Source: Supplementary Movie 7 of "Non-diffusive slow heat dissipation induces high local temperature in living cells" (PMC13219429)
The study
The authors heat a small spot inside living cultured COS7 cells with a focused infrared laser (1480 nm, focus about 1.3 µm) and follow temperature with a fluorescent polymer thermometer, FPT, microinjected into the cells. The fluorescence lifetime of FPT depends on temperature and is read by fast fluorescence lifetime imaging.

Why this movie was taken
It maps temperature in a small region of the nucleus; Supplementary Movie 6 is the cytoplasmic counterpart. The nucleus was heated at 0.83 mW for 5 s. Each coloured square is one pixel of the map. Colour gives ΔT, the difference from the temperature after relaxation, from 0 °C (dark blue) to 5 °C (dark red); values outside this range cannot be told apart. According to the methods, the map is an average of recordings from 10 cells, aligned to the moment the laser was stopped. Single panel, one frame every 41 ms, printed clock 0.000 to 3.977 s. Zero appears to be at about the laser stop, but whether the first frame is just before or just after it is not stated. No scale bar.

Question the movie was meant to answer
How does the temperature distribution in the heated nuclear region change over time around the end of local heating?

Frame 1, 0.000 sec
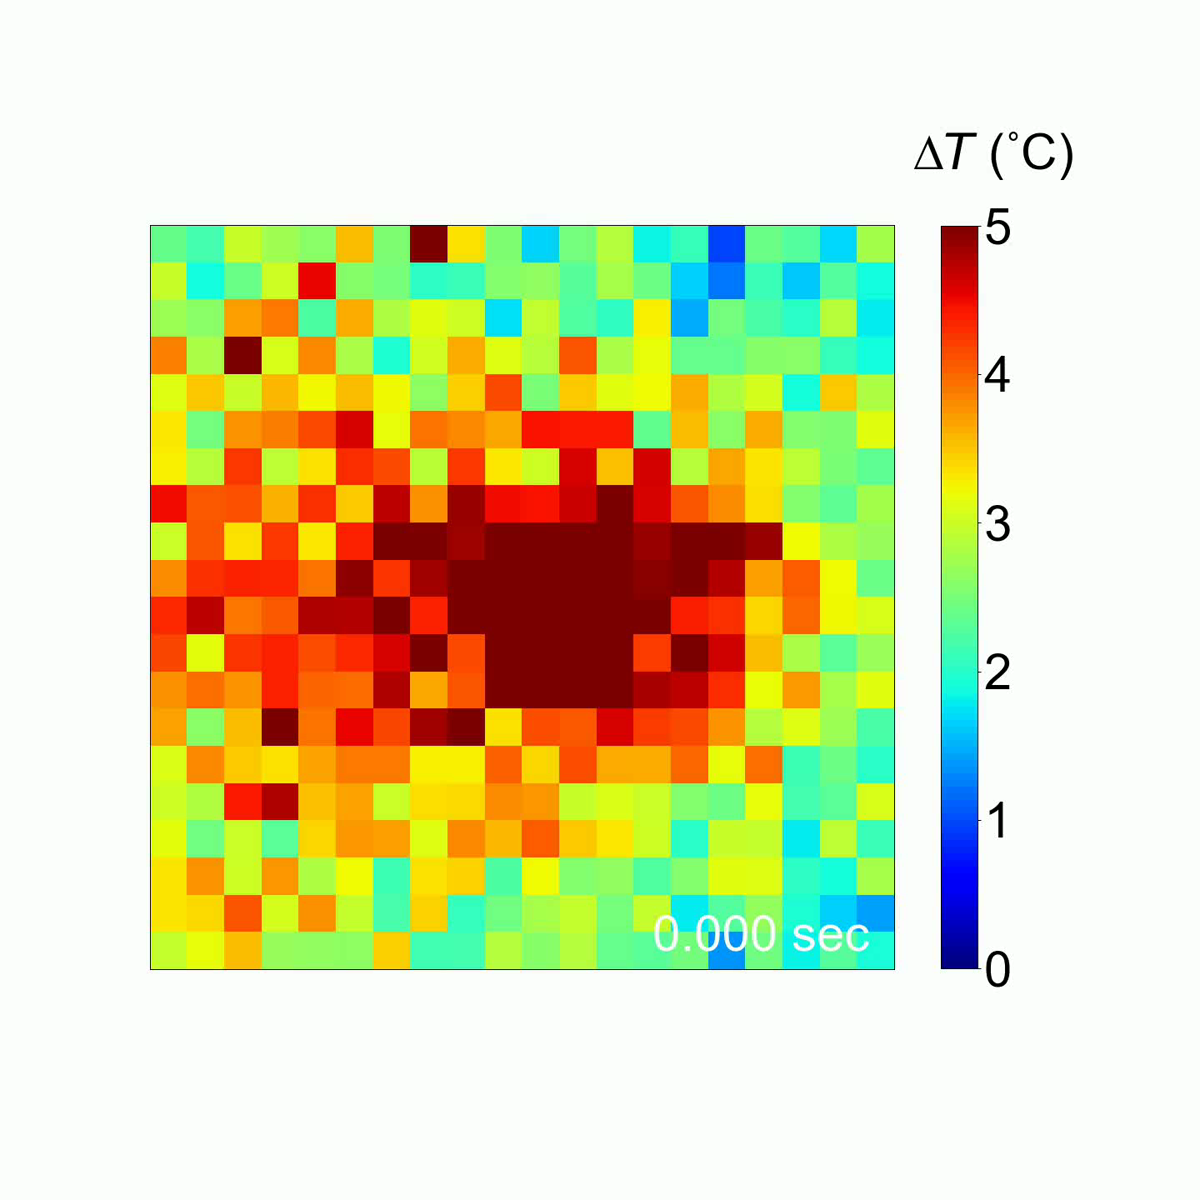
The nucleus of COS7 cells is being held out of thermal equilibrium: nucleoplasm at the laser focus is at least 5 °C above its relaxed temperature, while its surroundings are warmed less. The nucleus is a crowded aqueous compartment of chromatin, RNA, proteins and nuclear bodies. Its water absorbs 1480 nm light and turns it into heat, which normally spreads by conduction into the rest of the nucleus, the cytoplasm and the medium. FPT reports this through its temperature-dependent fluorescence lifetime. The experiment asks how the nucleus sheds heat once the input stops. In plain water, micrometre-scale gradients should fade in well under a millisecond, far less than one 41 ms frame, so a lasting gradient would need another explanation.

Here the core saturates the scale, so its true peak is hidden. ΔT falls to about 4–4.5 °C just around it and to about 2–3.5 °C over much of the periphery, so warming reaches the edge of the mapped region. One flank stays near 4 °C while the opposite one is closer to 2.5 °C; with ten cells averaged, I would not assign that asymmetry to a nuclear structure. Isolated extreme values are probably lifetime noise. This profile fits heating still on or only just ended; the frame cannot distinguish them.

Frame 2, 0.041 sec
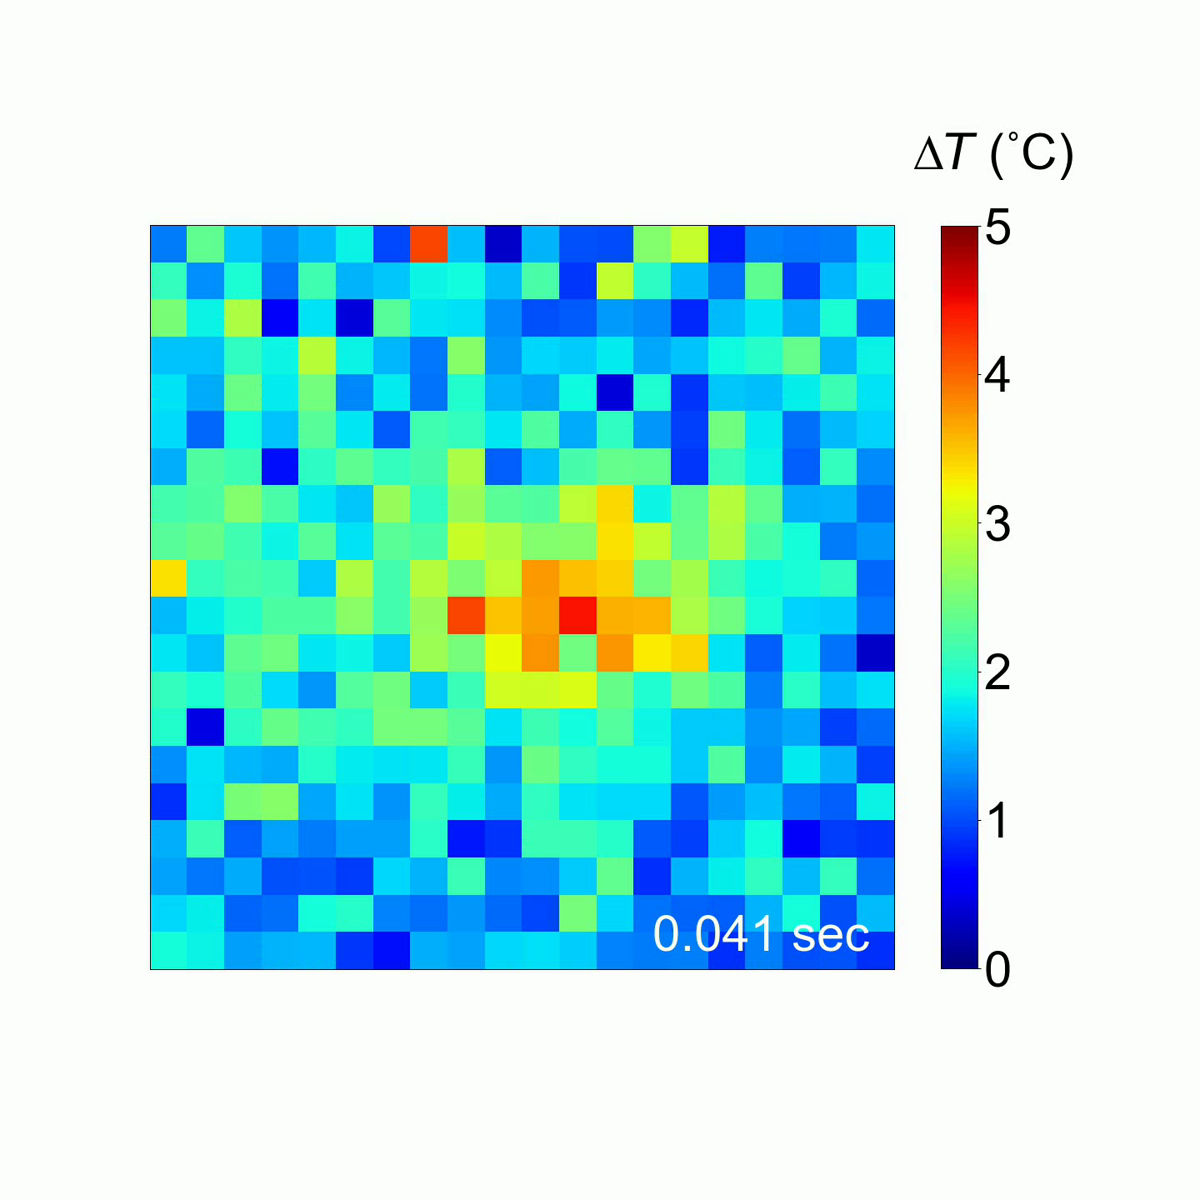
The nucleus loses much of its excess heat within one frame interval, so the laser's input has most likely ended. At the focus, nucleoplasm falls from at least 5 °C to roughly 3–4 °C. The nucleoplasm just around it cools at the same time, from about 4–4.5 °C to a little over 2 °C, and the periphery from about 3 °C to 1.6 °C. No outer zone warms as the core cools, so heat is not merely being redistributed inside this patch; it probably conducts out of it, into the rest of the cell and the medium.

The focus nevertheless stays some 2 °C warmer than the edge. Conduction through plain water should have erased that gradient if this frame lies wholly after the stop. Heat may be leaving the nucleus unusually slowly, or FPT's lifetime may lag behind temperature. A more ordinary possibility is that this frame's exposure, or imperfect alignment of the ten cells, includes some heating. Whether the warm centre survives in later frames will help decide.

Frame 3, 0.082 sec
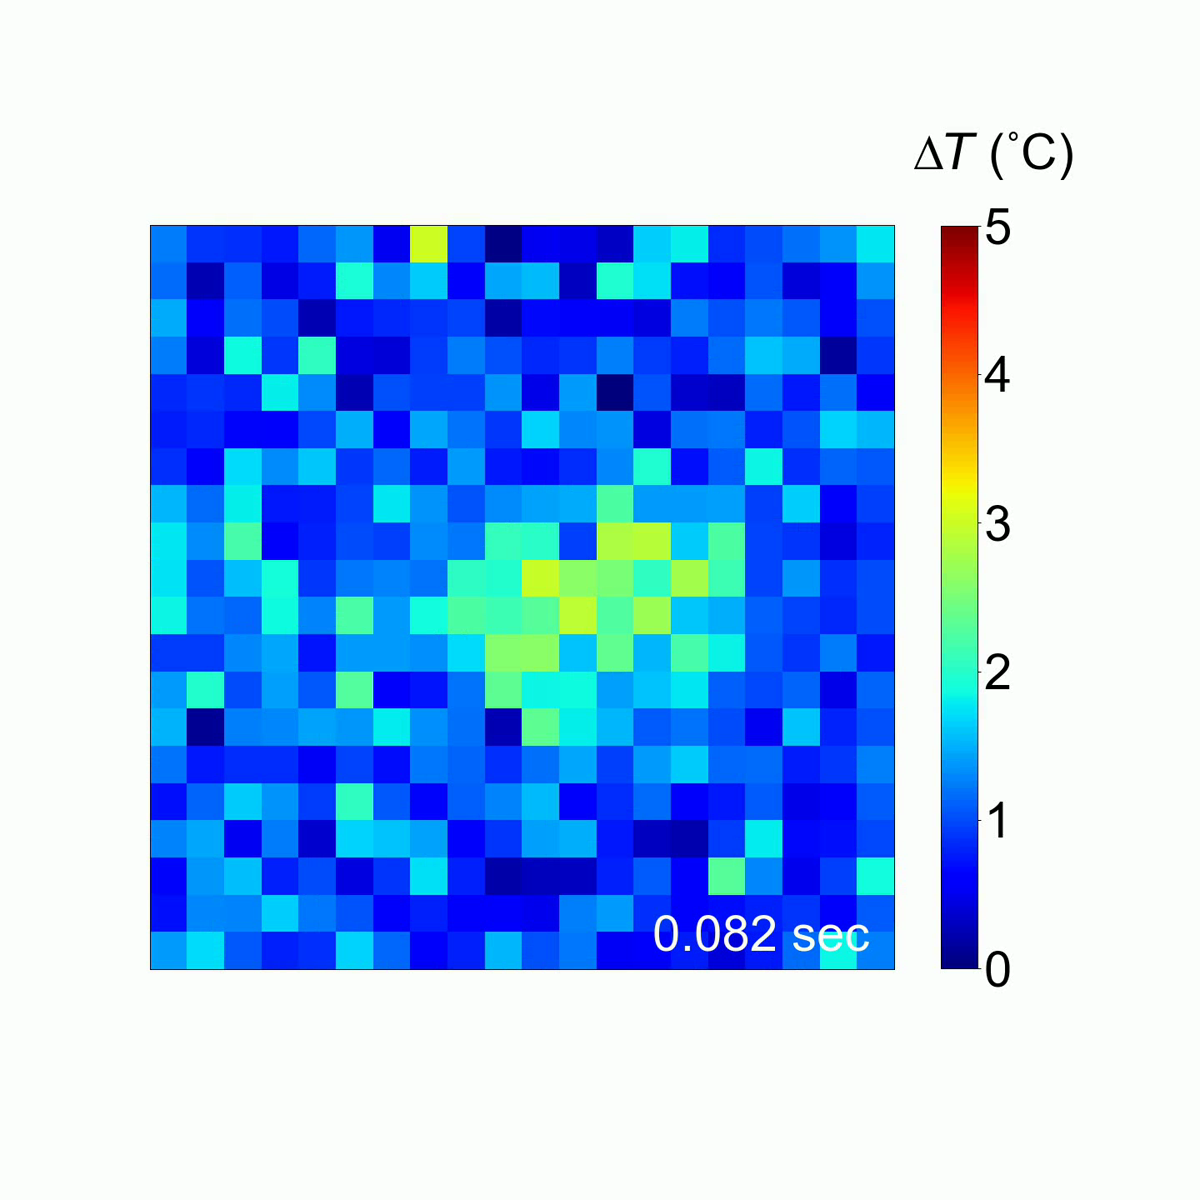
The nucleus is still shedding heat, and nucleoplasm at the focus remains warmer than its surroundings. The core drops from about 3–4 °C to 2–3 °C, while the surrounding nucleoplasm falls from near 2 °C to roughly 1 °C. The centre's excess thus shrinks from about 2 °C to about 1.5 °C, without the warm patch clearly broadening.

Two components probably overlap. The broad excess could be ordinary conduction: the beam also warms water beyond this patch, and a volume of order 100 µm takes tens of milliseconds to cool. That does not explain the surviving local peak, which water should erase far faster. Its persistence through a second interval weakens the idea that one exposure merely included some heating, though alignment errors of a frame or more among cells could still contribute. Slow heat release by the crowded nucleoplasm fits, but so does delayed recovery of FPT, or a lingering heat-induced change in its surroundings that alters its lifetime. This map alone cannot separate them.

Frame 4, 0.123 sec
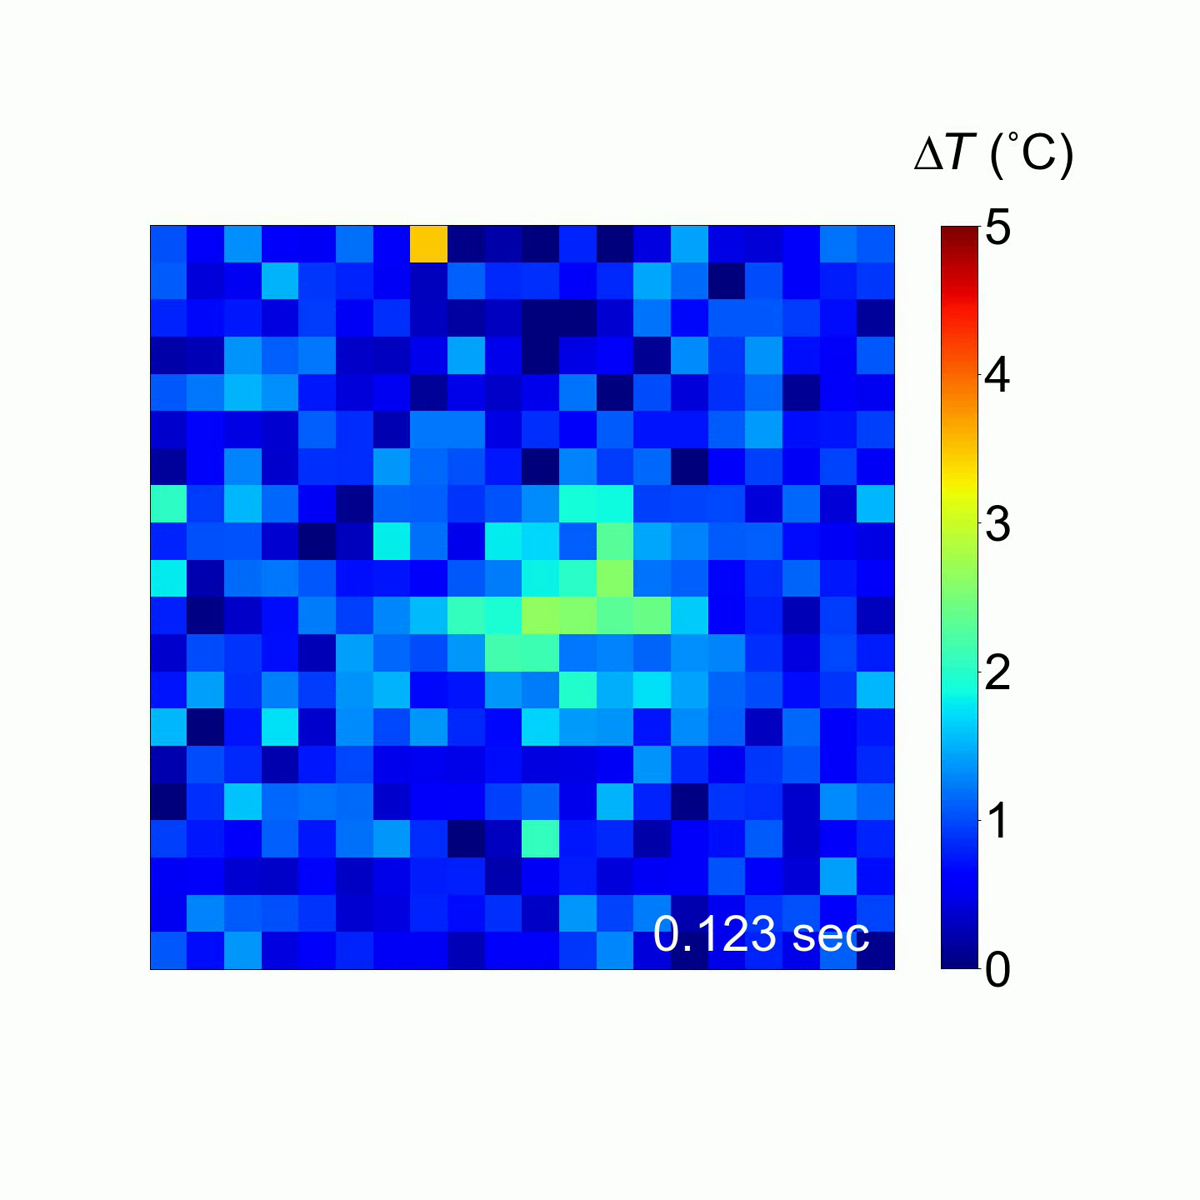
Cooling of the nucleus is slowing. The core drops by only about half a degree, to roughly 2–2.5 °C at its warmest, compared with about 1 °C in the previous interval. The periphery slips from about 1 °C to 0.7 °C. At the focus itself, local excess now makes up more than half of what is left, about 1.1 of 1.9 °C. The broad component is not spent, however: it is about a quarter of its starting value and still covers the whole mapped region.

The warm patch stays in place and does not widen. Heat spreading from the focus by conduction should instead flatten and widen the peak. Survival through a third interval also makes misalignment of the ten recordings a weaker explanation, since it would now need errors of several frames. Slow local heat release remains possible. So does a lingering change in FPT or the nucleoplasm around it, although freely diffusing FPT molecules would probably carry such a signal outward.

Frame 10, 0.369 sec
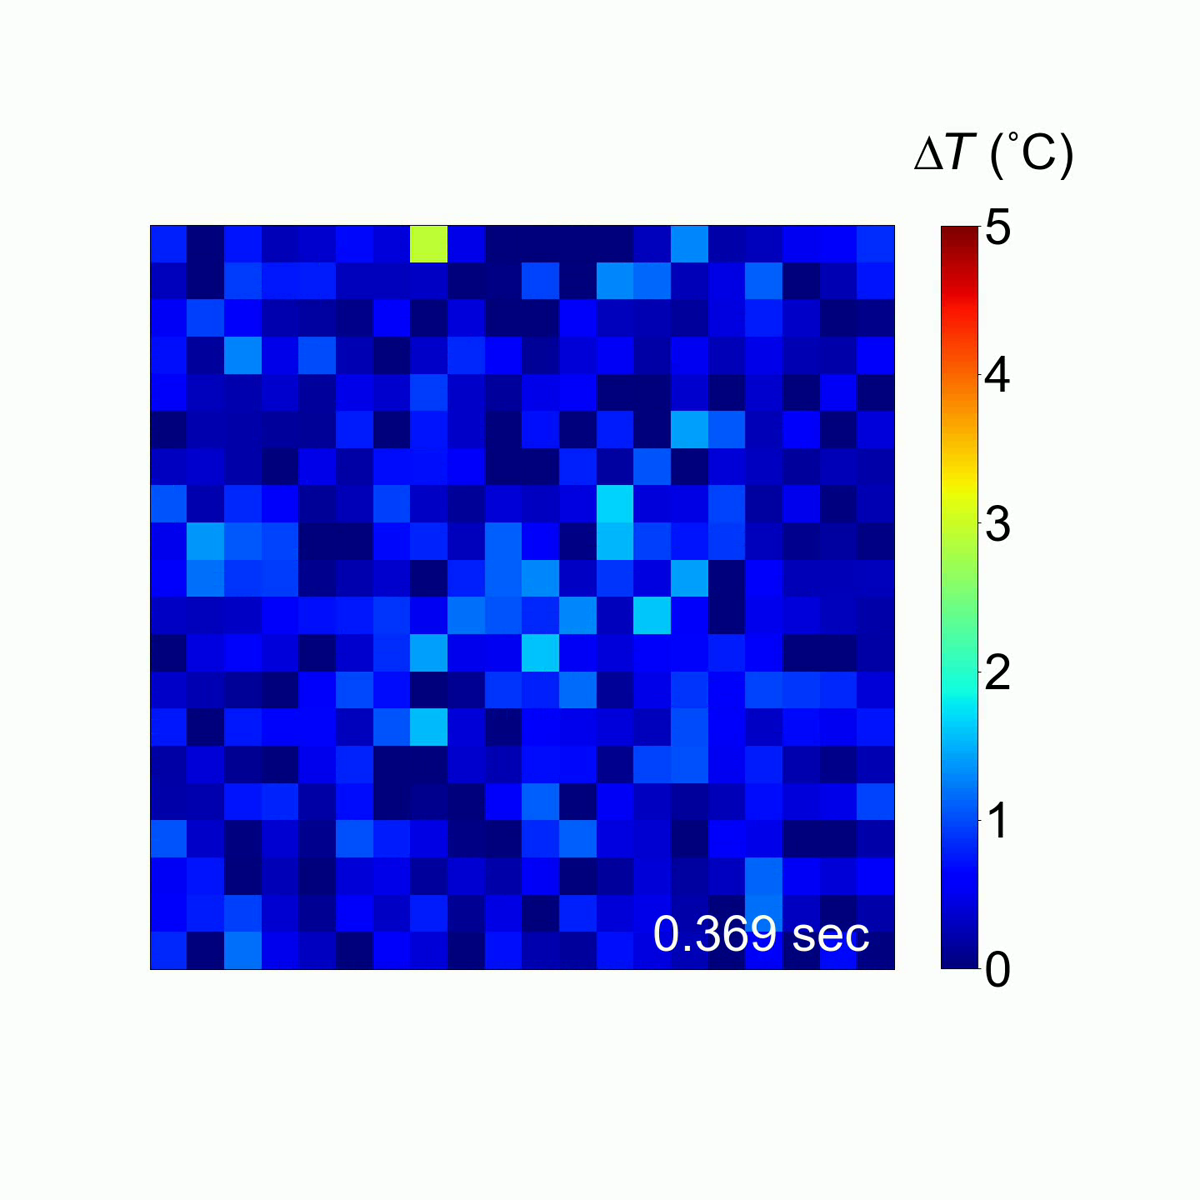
The nucleus keeps cooling on both scales at once. The periphery falls from about 0.7 °C to 0.36 °C, and the heated nucleoplasm at the focus, on average, from about 1.9 to 1.2 °C by 0.205 s, 1.0 °C by 0.328 s and 0.85 °C by 0.369 s. The core's excess over the periphery thus shrinks from about 1.1 to 0.5 °C, at least a hundred times slower than conduction across a micrometre of water allows.

The local patch fades in place, with no widening and no warm ring moving outward. Slow heat release from heated macromolecules fits, as does delayed FPT recovery. My earlier diffusion argument was too strong: exchange of affected FPT with fresh FPT could also dilute a lingering signal below the noise. The broad component needs nothing unusual, because water warmed over a large volume during 5 s of heating loses its heat ever more slowly. One spot at the edge stays at about 2–3.5 °C throughout, so it probably reflects a fixed lifetime offset rather than random noise, as I suggested earlier.

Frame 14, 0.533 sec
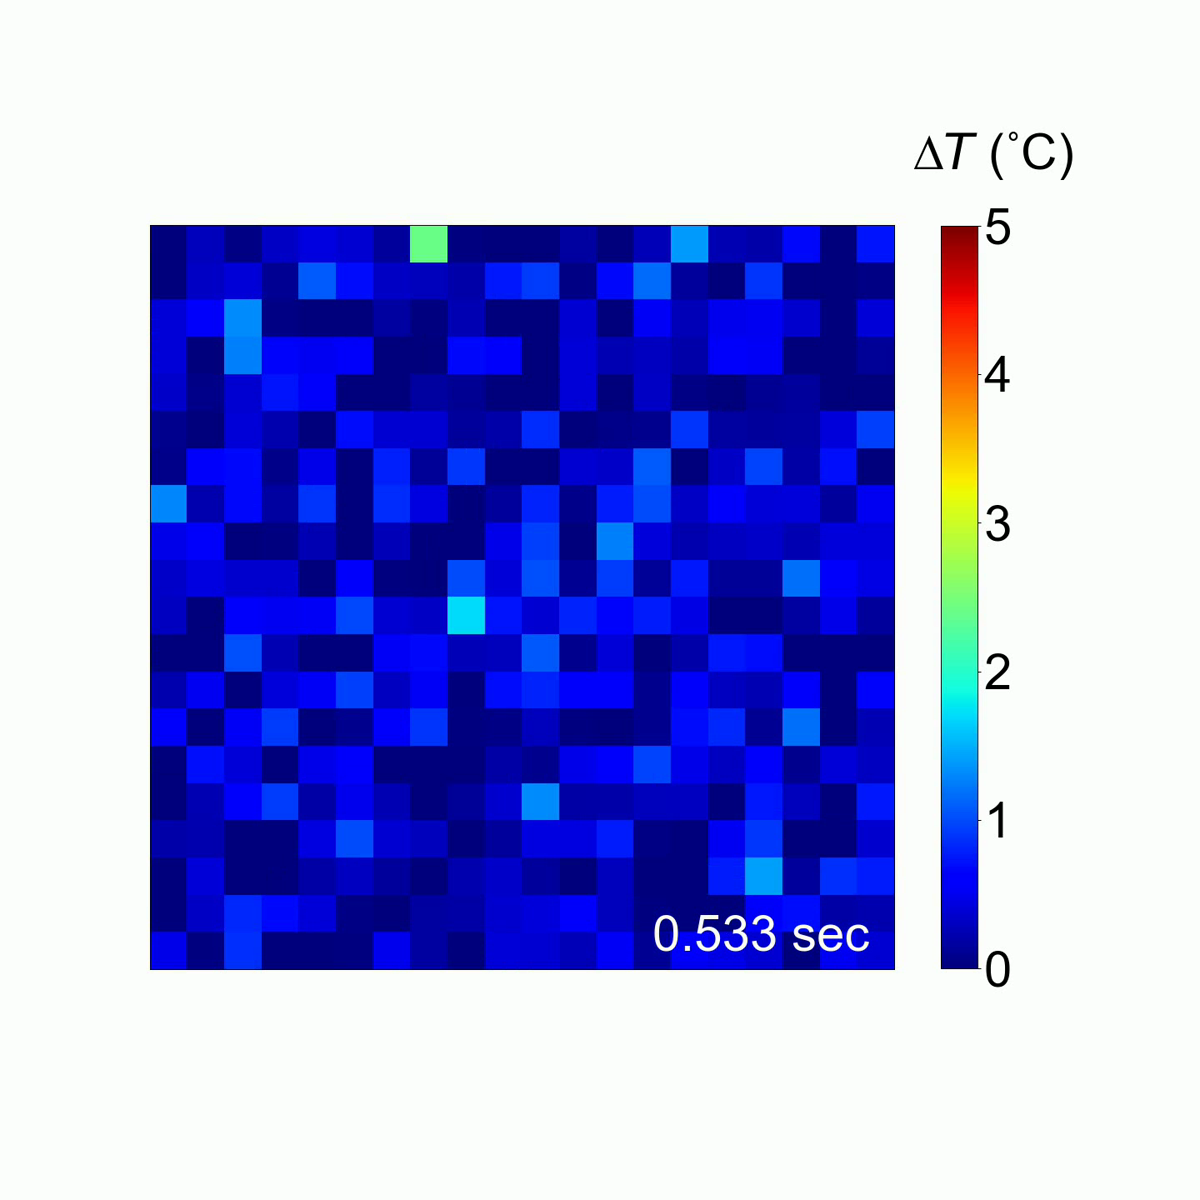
The nucleus is still cooling slowly, and the heated nucleoplasm stays distinctly warmer than its surroundings. The core averages about 0.87 °C at 0.410 s, 0.75–0.8 °C at 0.451–0.492 s and 0.57 °C at 0.533 s. Its warmest spots, near 1.5 °C at first, become fewer and harder to tell from noise one by one. Taken together, though, core nucleoplasm in this interval reads higher than any other equally sized part of the map, by about 0.4 °C over the periphery. The local relaxation therefore has a tail well beyond 0.2 s.

The surroundings cool too, from about 0.35 to 0.25 °C, and the share of the map reading zero rises from about a fifth to a quarter. Negative values are displayed as zero, which pushes the visible average up, but allowing for that still leaves the periphery above its relaxed temperature. The slow local tail fits gradual heat release by nuclear macromolecules, or slow recovery or exchange of FPT, and its shape cannot distinguish them.

